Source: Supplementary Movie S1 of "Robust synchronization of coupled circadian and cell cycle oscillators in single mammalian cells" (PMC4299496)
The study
The authors film single mouse NIH3T3 fibroblasts for several days, follow the circadian clock and cell divisions in each cell, and use statistics and modelling to ask whether, and in which direction, the two cycles influence each other.

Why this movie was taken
It is an example of the raw time-lapse recordings from which nuclei were segmented and tracked. The cells are NIH3T3-Rev-VNP1, carrying a destabilised, nuclear-localised YFP driven by the Rev-Erbα promoter, a direct target of the clock activator CLOCK/BMAL1. Bright spots are nuclei; brightness reports the circadian reporter level. Because the YFP is nuclear, the signal dips briefly when the nuclear envelope breaks down at division. Single greyscale panel, widefield, 20× objective. The paper's recordings are one image every 30 min for 72 h, which fits the 144 frames; no clock or scale bar is visible in the frames shown. The caption gives no condition; untreated cells at 37°C are likely but not confirmed.

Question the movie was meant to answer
How does reporter brightness change over time in individual nuclei, when do cells divide, and is there any relation in timing between the two?

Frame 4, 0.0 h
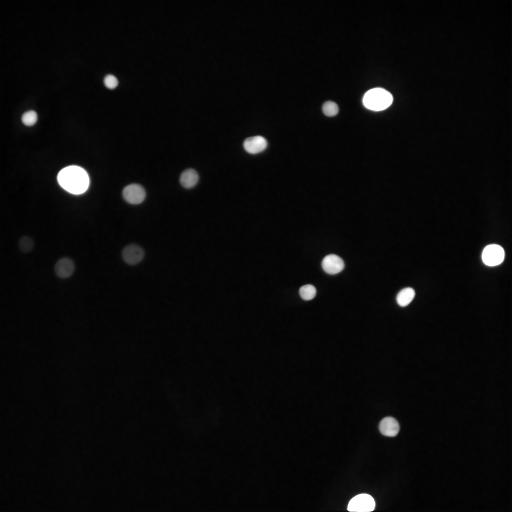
Each of these NIH3T3 fibroblasts carries its own circadian clock and, if it is proliferating, a cell cycle of similar length, roughly a day. In the clock, CLOCK/BMAL1 drives transcription of its own repressors, PER and CRY, and of Rev-Erbα, whose product represses Bmal1. PER/CRY then shut the activator down until they are degraded, and the loop restarts. The Rev-Erbα promoter drives the YFP here, and because the protein is short-lived, its nuclear level should follow promoter activity with a modest lag. Following each nucleus for days, through its divisions, tests whether the reporter peaks at a preferred time relative to mitosis.

At the start, about 17 well-separated nuclei hold very different amounts of YFP, from barely above background to saturating in four cells, with dim and bright cells lying close together. That fits fibroblasts whose clocks are out of phase, but stable differences in reporter expression between cells could produce the same spread; only time courses will separate them. All the nuclei look smooth-edged and intact, so these cells are in interphase, and darker patches inside some are probably nucleoli. Nuclear size also varies, and the smaller nuclei may belong to recently divided cells, though no division has been seen yet.

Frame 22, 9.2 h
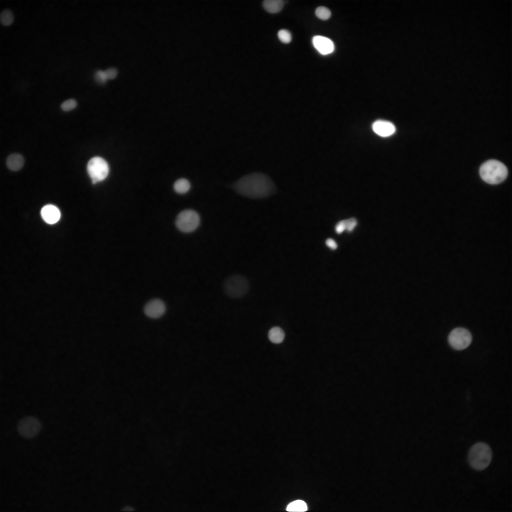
Two things happen together in these fibroblasts: Rev-Erbα reporter falls in most intact nuclei, and about half of the cells divide. At least eight complete mitosis, including three of the four saturated cells, whose large nuclei fit late G2. At envelope breakdown the YFP spills into the cytoplasm, as in the faint, spindle-shaped cell now probably entering mitosis near the centre. As envelopes re-form, the daughters import it back, showing compact, bright nuclei inside glowing cell bodies and later clear cytoplasm. This redistribution changes nuclear brightness without any change in promoter activity.

Most unsaturated interphase nuclei, dim and bright alike, lose more than half their signal in the first 4–6 h while background stays flat. Nuclear growth dilutes YFP only partly, so falling promoter activity with continued degradation is likely. Such a shared fall suggests partly aligned clocks, perhaps after handling, although reporter bleaching is not excluded. A central cell that dims this way then divides, but so do saturated cells whose trend is hidden. A preferred clock phase for division cannot yet be read.

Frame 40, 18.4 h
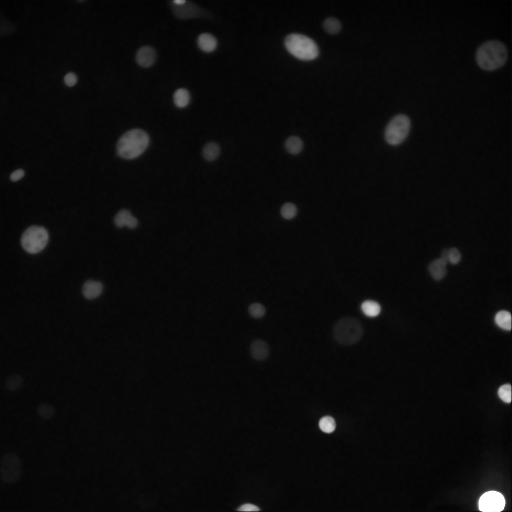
Falling Rev-Erbα reporter now dominates in these fibroblasts. The saturated nuclei tracked from 9.2 h dim over several hours, expose their nucleoli and enlarge without dividing, as expected if promoter activity falls while YFP is degraded and the cells grow through interphase. A small nucleus in the lower field brightens meanwhile, so bleaching alone cannot explain the decline.

Divisions continue. The spindle-shaped central cell has divided by 10.7 h, confirming mitosis; a right-hand cell has by about 12 h, a left-hand one is dividing near 15 h, and an upper one has divided by 17 h.

The pair born near 9 h is informative. The round daughter dims, brightens to a peak near 14 h, then fades. That rise outlasts YFP re-import, suggesting promoter activity peaking about five hours after division. The lobed nucleus beside it, probably its sister after faulty chromosome segregation, follows a weaker, similarly timed course, consistent with inherited clock phase. One family cannot establish coupling or its direction.

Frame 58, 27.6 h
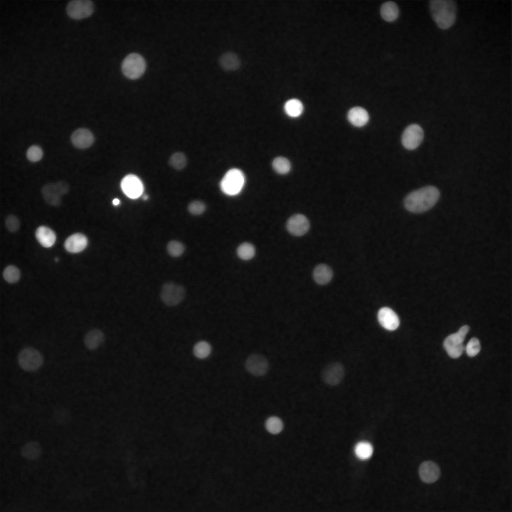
These fibroblasts show a wave of divisions, many at low Rev-Erbα reporter levels, followed in several families by a rise. At least six divide, including dim cells near the centre and lower right. The large upper-left nucleus, still intact at 23 h, has divided by 24.5 h; its left-hand neighbour is then in mitosis, its YFP spread through the cell, and has two daughters by 26 h. Bright specks beside the upper-left daughters are probably micronuclei formed from missegregated chromosomes.

A pair born near the top around 19 h brightens nearly in step to a peak near 24.5 h, five to six hours after birth. By 27.6 h it has fallen by roughly half relative to background, which more than doubles late in this interval through display rescaling. The upper-left daughters hold or raise their YFP concentration as they enlarge, so some is probably newly made. Another central nucleus reaches a trough near 22.5 h, then rises without dividing even relative to background, so the rise does not require an immediately preceding mitosis. Division before a reporter rise is emerging, but direction remains unresolved.

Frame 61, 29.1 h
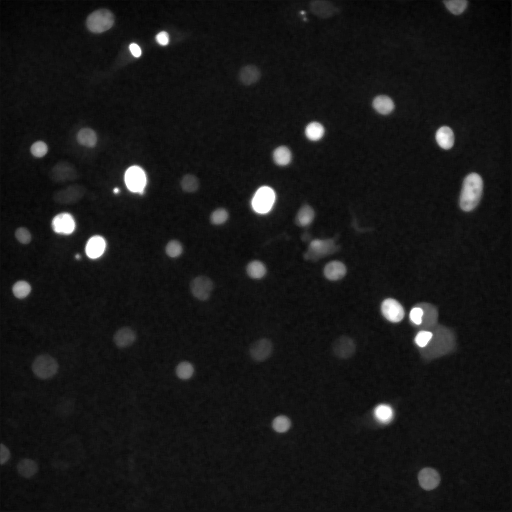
Four of these fibroblasts enter mitosis almost together, all at low to intermediate Rev-Erbα reporter levels, while none of the saturated cells divides. The upper-left cell loses its nuclear envelope between 28.1 and 28.6 h, and by 29.1 h has two small nuclei brighter than the parent; re-import into a smaller volume explains that better than a burst of transcription. On the right, a lobed nucleus and its small companion release YFP into one shared cytoplasm, so they belonged to a single cell, which rounds up and splits. A dim, lobed left-hand nucleus also gives way to two faint daughters. The central cell breaks into irregular, blebbing bodies with thin strands left behind, probably cytokinesis with retraction fibres, though death is not excluded.

The left-hand pair, probably the sisters born by 26 h, brightens in step to saturation with nuclei intact while two upper central nuclei dim. Rescaling cannot explain both, so new YFP synthesis is likely, supporting a reporter rise soon after division.

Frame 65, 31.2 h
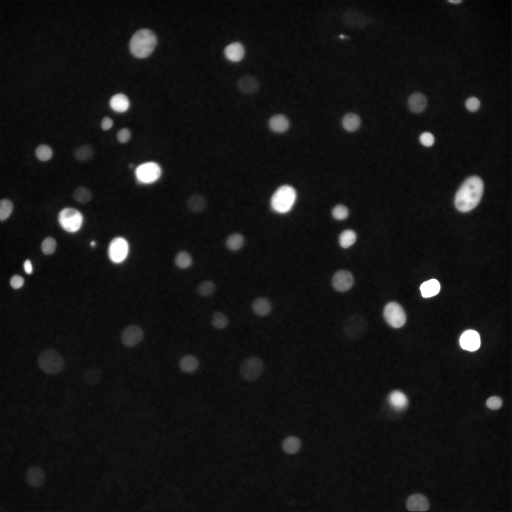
The division wave continues: four more of these fibroblasts enter and finish mitosis, and the blebbing central cell resolves into two compact, intact daughter nuclei by 29.6 h, so it was dividing, not dying. The new dividers range from dim, just left of centre and upper left, to fairly bright at upper right; none is saturated. Each fills with diffuse YFP as its envelope breaks down and has two small nuclei 0.5–1 h later.

Early daughter brightness remains a poor readout of the clock. The right-hand daughters clear YFP from their cytoplasm, and their nuclei expand yet stay saturated, hinting at new synthesis that saturation prevents us measuring. The earlier upper-left daughters also expand and look dimmer by 31.2 h, but background dims as much, so their YFP concentration holds roughly steady. Holding it in a growing nucleus also suggests some new synthesis, balancing dilution and degradation.

The left-hand pair remains bright; hints of a peak are within frame-to-frame display changes. Mitosis at low to moderate reporter levels remains the commoner pattern, but timing alone cannot show direction.

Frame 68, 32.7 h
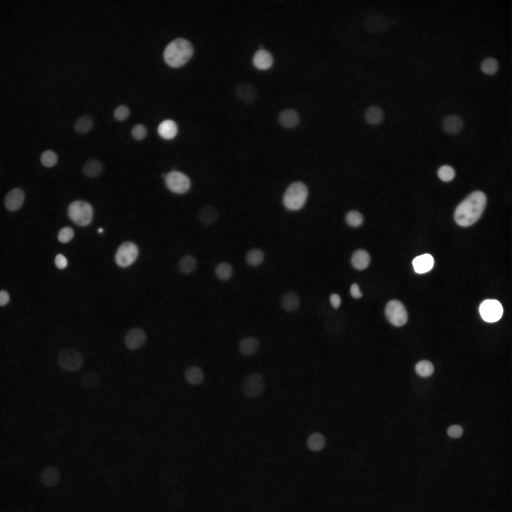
One more fibroblast divides, at an intermediate Rev-Erbα reporter level, while two sister pairs pass their reporter peak together. The divider, right of centre, has an intact nucleus at 31.2 h, YFP spread through its cytoplasm at 31.7 h and two faint daughter bodies at 32.2 h. By 32.7 h both daughters have concentrated YFP in small nuclei, so the transit from envelope breakdown to import takes about an hour.

The left-hand pair, born near 25.5 h, falls below saturation with nuclei intact, revealing probable nucleoli. So do the nucleus above them and the central one, which are the two sisters born at 24 h in the upper left and now far apart. Part of this is display rescaling, since background falls too, but all four also fall relative to the large right-hand nucleus. They had been saturated since about 27–28 h, so their peaks lie somewhere between then and 31.7 h, roughly three to eight hours after birth. Separated sisters falling in step fit an inherited clock phase. A repeated lag suggests linked cycles, but does not show which leads.

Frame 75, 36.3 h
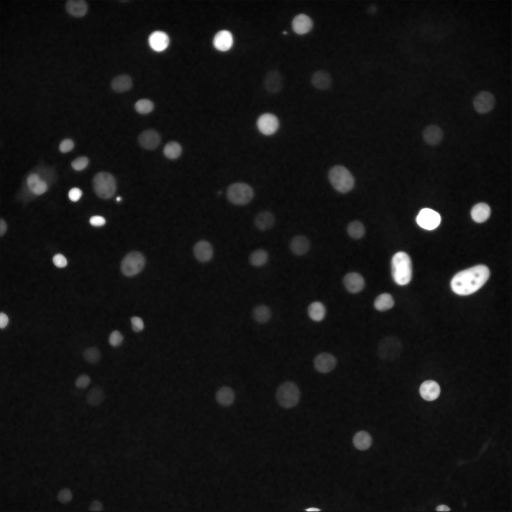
The division wave continues, but these fibroblasts now divide at very different Rev-Erbα reporter levels. At least six complete mitosis. The large, bright upper nucleus loses its envelope between 33.7 and 34.2 h, fills a spindle-shaped cell with YFP and has two saturated daughters by 35.2 h. Two left-hand cells of moderate brightness also divide, as do three dimmer ones toward the lower left. Another left-hand cell shows paired nuclear bodies in a YFP-filled cytoplasm at 36.3 h, so it is probably in mitosis. The low-reporter pattern is therefore a tendency, not a requirement.

The left-hand pair, the nucleus above them and the central one keep dimming, to less than half their level at 31.7 h relative to background, so all four are well past their peak. Meanwhile the oval right-hand nucleus, the round daughter born near 9 h, climbs from a trough near 30 h to near saturation without having divided since birth. Opposite trends rule out rescaling alone and suggest new YFP synthesis in cells at a different clock phase. The right-of-centre daughters enlarge without obvious dimming, also suggesting synthesis. Direction remains unresolved.

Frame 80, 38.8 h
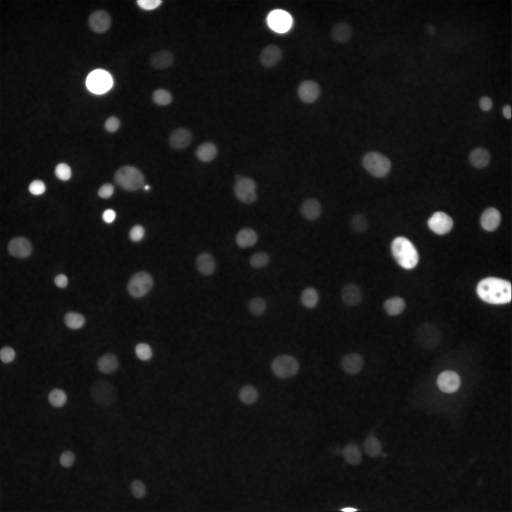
More of these fibroblasts divide, while cells born a few hours earlier raise or lower their Rev-Erbα reporter according to their own clocks. The left-hand cell was indeed in mitosis: its YFP spreads into two cell bodies by 36.8 h and is concentrated in two compact nuclei by 37.3 h. A dim upper-right cell fills with diffuse YFP at 37.8 h and has two small nuclei by 38.8 h. A moderately bright lower-right cell divides between 38.3 and 38.8 h. The bright nucleus above it has just dimmed within a hazy cytoplasm, probably the start of envelope breakdown.

Several small lower-left nuclei, probably daughters from the previous interval, enlarge and brighten, which suggests new synthesis. The upper saturated pair also expands without losing saturation. By contrast, the right-of-centre daughters fade from about 37 h, roughly five hours after birth, and a saturated right-hand nucleus falls below saturation while its large neighbour stays bright. The repeated lag supports coupling, but not its direction.

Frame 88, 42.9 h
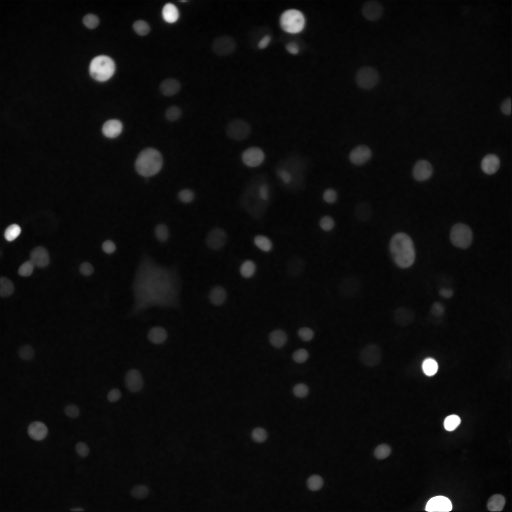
These fibroblasts go through the largest burst of division so far, mostly at low or intermediate Rev-Erbα reporter levels. At least ten cells divide, spread from the upper left to the lower centre. They include both sisters born at 24 h: the central one loses its envelope by 40.4 h and the other by 42.4 h. One of the left-hand pair born near 25.5 h has just released its YFP by 42.9 h. All three had passed a reporter peak by about 31 h, so each enters mitosis 16–18 h after birth, at or soon after its trough. Even a barely visible right-hand nucleus yields two faint daughters, so the cycle does not need high reporter to enter mitosis. The bright lower-right cell is an exception: it rounds up filled with YFP at 39.3 h and has two saturated nuclei by 40.3 h.

The oval right-hand nucleus and its upper neighbour fade steadily without dividing, probably because promoter activity has fallen. The upper pair born by 35.2 h stays saturated until about 41 h, then shows nucleoli by 42.4 h, fitting a peak about six to eight hours after birth. Shared ancestry explains part of the clustering, so the direction of coupling remains open.

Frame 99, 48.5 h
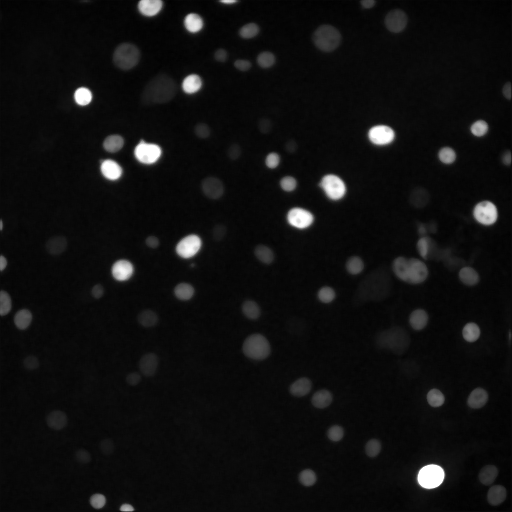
Rev-Erbα reporter rises almost in step in three pairs of sister fibroblasts within about five hours of birth. The central pair, already forming at 42.9 h, the left-hand pair separated by 43.9 h and the upper-left pair just dividing then all enlarge while brightening to near saturation by 48.5 h. Their mothers were themselves bright near 30 h, so reporter highs recur about 18–20 h apart in these dividing lineages. The left-hand daughters first dim as import ends and their nuclei expand, so the later rise is probably new synthesis. Such matched sisters fit an inherited clock phase.

Two large upper nuclei, the sisters born by 35.2 h, fade without dividing, so rescaling cannot explain these rises. Two right-hand nuclei brighten without dividing in this interval. The lower-right pair born by 40.3 h stays saturated until about 45 h, then fades in step, so it too turns down about five hours after birth.

Divisions continue at low to moderate levels, with several hazy cells at 48.5 h probably in mitosis. The right-hand cell that filled with YFP by 47.0 h is now fragmented; blebbing cytokinesis or death are both possible. The mitosis-then-rise pattern strengthens, without showing direction.

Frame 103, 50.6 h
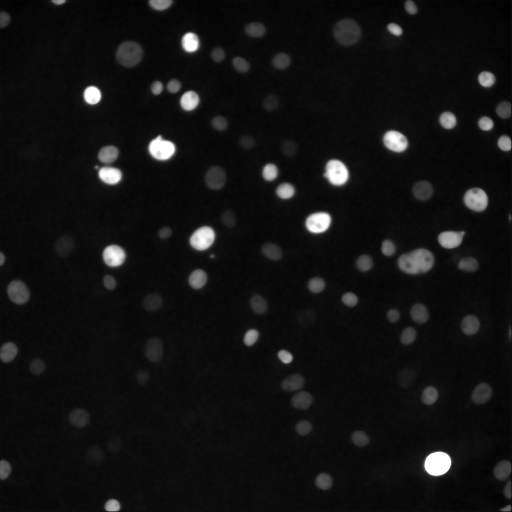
Five more of these fibroblasts divide, all at low to moderate Rev-Erbα reporter levels. The three hazy cells from 48.5 h were indeed in mitosis: the two right of centre have daughters by 49.0 h, the upper-left one by 49.5 h. The lower-centre cell, compact and bright at 48.0 h, is already a larger, dimmer, rounded body at 48.5 h, so its envelope had broken down; two compact, bright daughters stand there by 49.0 h. The upper-right cell fills with YFP at 49.5 h and has two nuclei by 50.6 h.

The fragmented right-hand cell now has one bright, pointed nucleus while its debris fades. Complete death is therefore excluded; a faulty division, or loss of a sister, is likely.

The saturated central and left-hand pairs reveal nucleoli, probably nearing or just passing their peak six to seven hours after birth. A smaller central pair brightens slightly in step meanwhile, no more than background does, so it holds its reporter level while the older pairs turn down. The lag between division and peak recurs, but its cause remains open.

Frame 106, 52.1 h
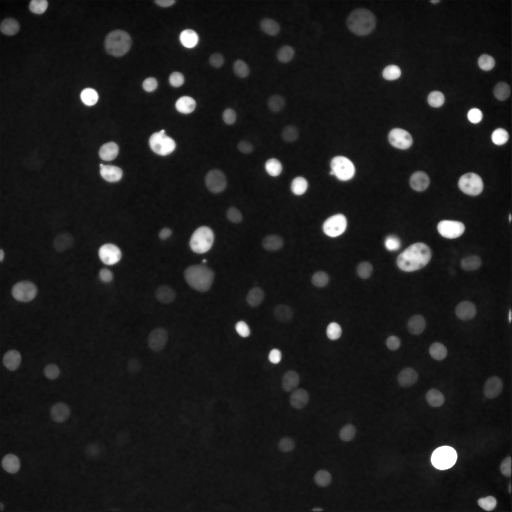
Few of these fibroblasts divide now; most of the change separates young nuclei that hold their Rev-Erbα reporter from older ones whose reporter falls. The two nuclei near the right edge, the small central pair and the lower-centre daughters all look brighter, but background about doubles through display rescaling. Allowing for that, the right-edge nuclei and lower-centre daughters roughly keep their level, whereas the small central pair has already turned down, about three to four hours after its birth near 47 h. The upper-right interphase nucleus and the left-hand saturated nucleus barely change on the display and show nucleoli, so their reporter has fallen to about half. That is expected if promoter activity has declined in the older nuclei while synthesis still offsets degradation in the young ones.

The surviving nucleus of the fragmented right-hand cell loses its point, smooths and keeps its reporter, so it remains viable. Nearby, a small nucleus shrinks, brightens sharply and gains a haze; cell rounding before death or an abnormal division are both possible.

A left-of-centre nucleus, intact at 51.6 h, becomes a larger, dimmer body by 52.1 h, probably envelope breakdown. The link between division and later reporter level recurs, without showing direction.

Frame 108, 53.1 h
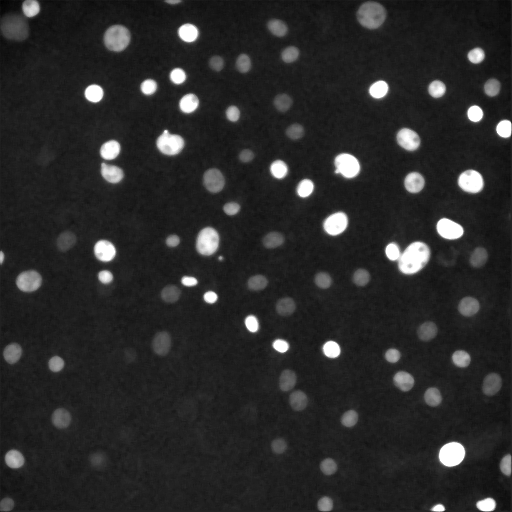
One fibroblast completes mitosis in this interval and another appears to be starting. The enlarged left-of-centre body was indeed a cell after envelope breakdown: by 52.6 h its YFP fills two separating, irregular cell bodies, and by 53.1 h two small, bright nuclei have re-formed. Their brightness mostly reflects import and concentration of the parent's YFP, not yet a Rev-Erbα promoter response. At the upper-left edge, a moderately bright nucleus intact at 52.6 h becomes a large, dim body at 53.1 h, probably another envelope breakdown.

The small hazy nucleus beside the large right-hand one is smooth, compact and bright again, so the death or abnormal division suggested at 52.1 h now looks unlikely; transient rounding or defocus fits better.

Background and most nuclei brighten together about 1.6-fold by 53.1 h, so display rescaling, not transcription, makes the field brighter. The large right-hand nucleus reaches saturation and can no longer be read. The upper-right and left-hand nuclei hardly brighten at all, so their reporter has probably dropped by about a third within the hour, as expected for nuclei past their peak. Direction remains unresolved.

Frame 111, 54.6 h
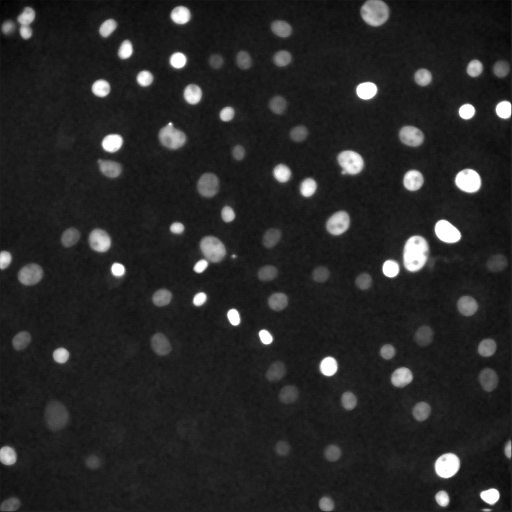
Two more of these fibroblasts complete mitosis, both from dim to intermediate Rev-Erbα reporter levels. The large upper-left nucleus, one of the sisters born by 35.2 h, is intact at 53.1 h and has lost its envelope by 53.6 h. Its YFP fills the cell, then two hazy daughter bodies with bright nuclei at 54.1 h, and is concentrated in two compact nuclei by 54.6 h. This cell was saturated until about 41 h and then faded, so it divides about 18 h after birth and near its reporter trough. The edge cell was indeed in mitosis, and two small nuclei now lie beside its neighbour. A lower-left nucleus, intact at 54.1 h, swells into a dim, diffuse body, probably envelope breakdown.

Two large central-right nuclei and the small central pair steadily fall from saturation without dividing, while several dim or moderate left-hand nuclei and one near the centre brighten. Rescaling cannot produce both, so the first group is probably past its promoter peak and the second is making new YFP. The two central-right nuclei are sisters born near 43.4 h that peaked near 49 h; their parallel fall fits a post-division peak, still without showing direction.

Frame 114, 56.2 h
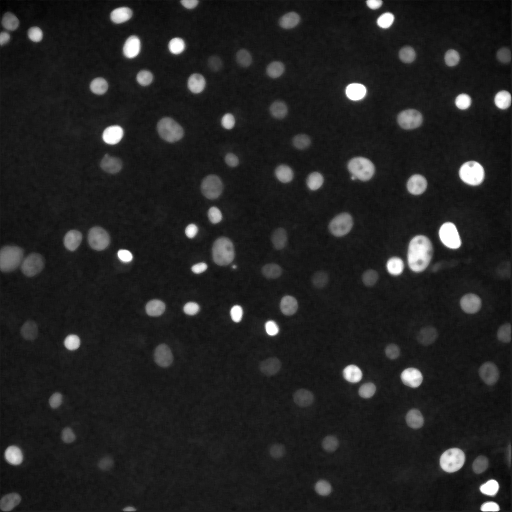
Two more of these fibroblasts complete mitosis while several interphase cells move in opposite directions through their clock cycle. The large upper-right nucleus, the second of the sisters born by 35.2 h, releases its YFP through the cell by 55.2 h, about 1.5 h after its sister. Like her, it had faded since about 43 h, so both divide 18–20 h after birth, near their reporter trough. At 55.7 h the cell is still hazy, with thin processes, and by 56.2 h it has two compact nuclei. Their near-saturation reflects concentrated, inherited YFP more than Rev-Erbα promoter activity. The dim lower-left body was indeed in mitosis: it splits at 55.2 h and has two small nuclei by 55.7 h. A left-edge nucleus becomes a large, dimmer body by 56.2 h, possibly envelope breakdown.

The two right-edge nuclei born near 49 h now fall from saturation in step, and the elongated central-right nucleus keeps fading, all undivided. Two upper-left nuclei and one toward the lower right brighten as they do, so rescaling alone fails and new synthesis is likely. Division after a reporter decline recurs, without establishing direction.

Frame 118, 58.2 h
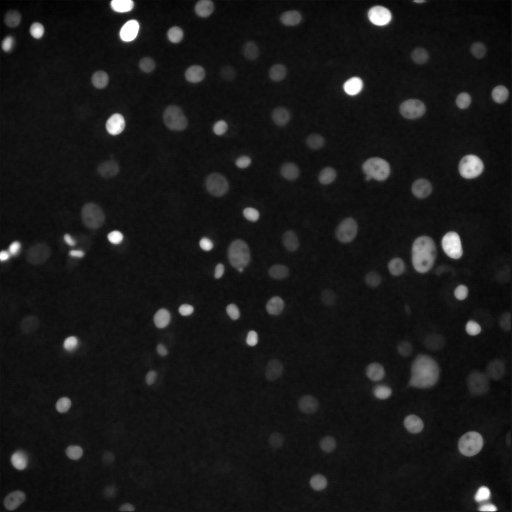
A cluster of divisions crosses a general fall in Rev-Erbα reporter. Five of these fibroblasts complete mitosis from low to moderate levels, including a barely visible lower-left cell that leaves two equally faint nuclei. The left-edge cell was indeed in mitosis and has two compact nuclei by 57.7 h. Its neighbour, one of the left-hand pair born by 43.9 h and brightest near 49 h, still holds YFP in a hazy-edged nucleus at 57.2 h. Its YFP fills the whole cell by 57.7 h, and two small, elongated daughters stand there by 58.2 h, only about 14 h after its own birth. The bright lower-right cell is an exception: intact at 57.2 h, it becomes spindle-shaped, then rounds up full of YFP, still undivided.

Many interphase nuclei dim, partly through display rescaling, but the right-edge and central nuclei fade while the lower-left pair born by 55.7 h brightens. One upper-right daughter expands markedly yet stays saturated, which suggests new synthesis against dilution. These rises within about two hours of birth extend the division-then-rise pattern, still without showing direction.

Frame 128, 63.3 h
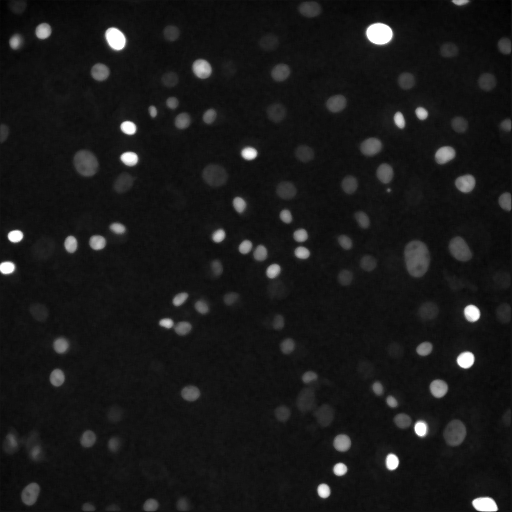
Another dense burst of division, at least ten cells, sweeps these fibroblasts at widely different Rev-Erbα reporter levels, many of them in large nuclei that had been fading. Among these are four daughters born at 43–44 h that were brightest near 49 h: the upper-left one, both central-right sisters and a central one lose their envelopes between 60.3 and 62.3 h, 16–19 h after birth and far below their peaks. The blebbed central-right nucleus splits by 61.8 h, and a bright speck, probably a micronucleus, later lies near its daughters. The upper-left one stays diffuse from 60.3 to 61.8 h, a slower mitosis than most. In contrast, the saturated upper-left nucleus fills its cell with YFP at 59.2 h, blebs through cytokinesis and has two nuclei by 60.3 h.

Two neighbouring lower-right families diverge. The cell rounded up at 58.2 h, bright before mitosis, has daughters by 58.8 h that fade within about four hours. The moderately bright cell below it divides by 60.8 h, and its daughters remain near saturation as import haze clears, suggesting new synthesis. Rescaling cannot explain both, so clock phase at division probably shapes what follows. The direction of coupling remains open.

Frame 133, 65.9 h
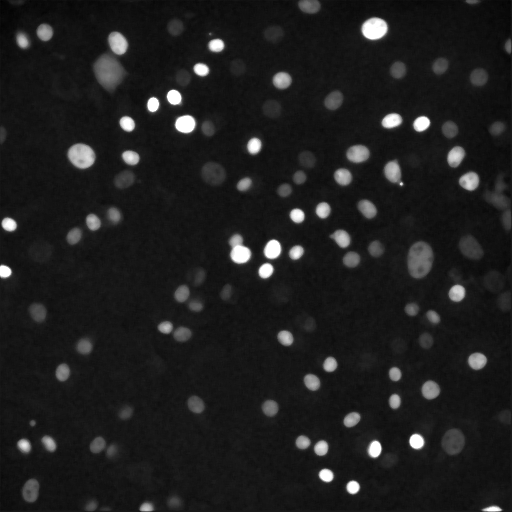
Division continues in these fibroblasts, mostly from low or intermediate Rev-Erbα reporter levels, while many small nuclei, probably daughters of the preceding burst, raise their reporter. Six cells complete mitosis. The upper cell left of centre fills with YFP at 63.8 h, blebs at 64.4 h and has two saturated nuclei by 64.9 h, a jump best explained by re-import. A dim central cell and a dim right-hand one keep faint daughters. A small speck near the new lower-left pair is probably a micronucleus. At 65.9 h, an upper-left nucleus that had brightened until 65.4 h has released its YFP, and the right-edge cell is blebbing, probably in cytokinesis.

Two small upper-left nuclei, their larger neighbour and several central nuclei brighten over about two hours, mostly to saturation, while the saturated upper-left pair and two lower-right nuclei fade. Rescaling cannot do both, so new synthesis is likely. The large left-hand nucleus also brightens without dividing, so the rise does not require an immediately preceding mitosis.

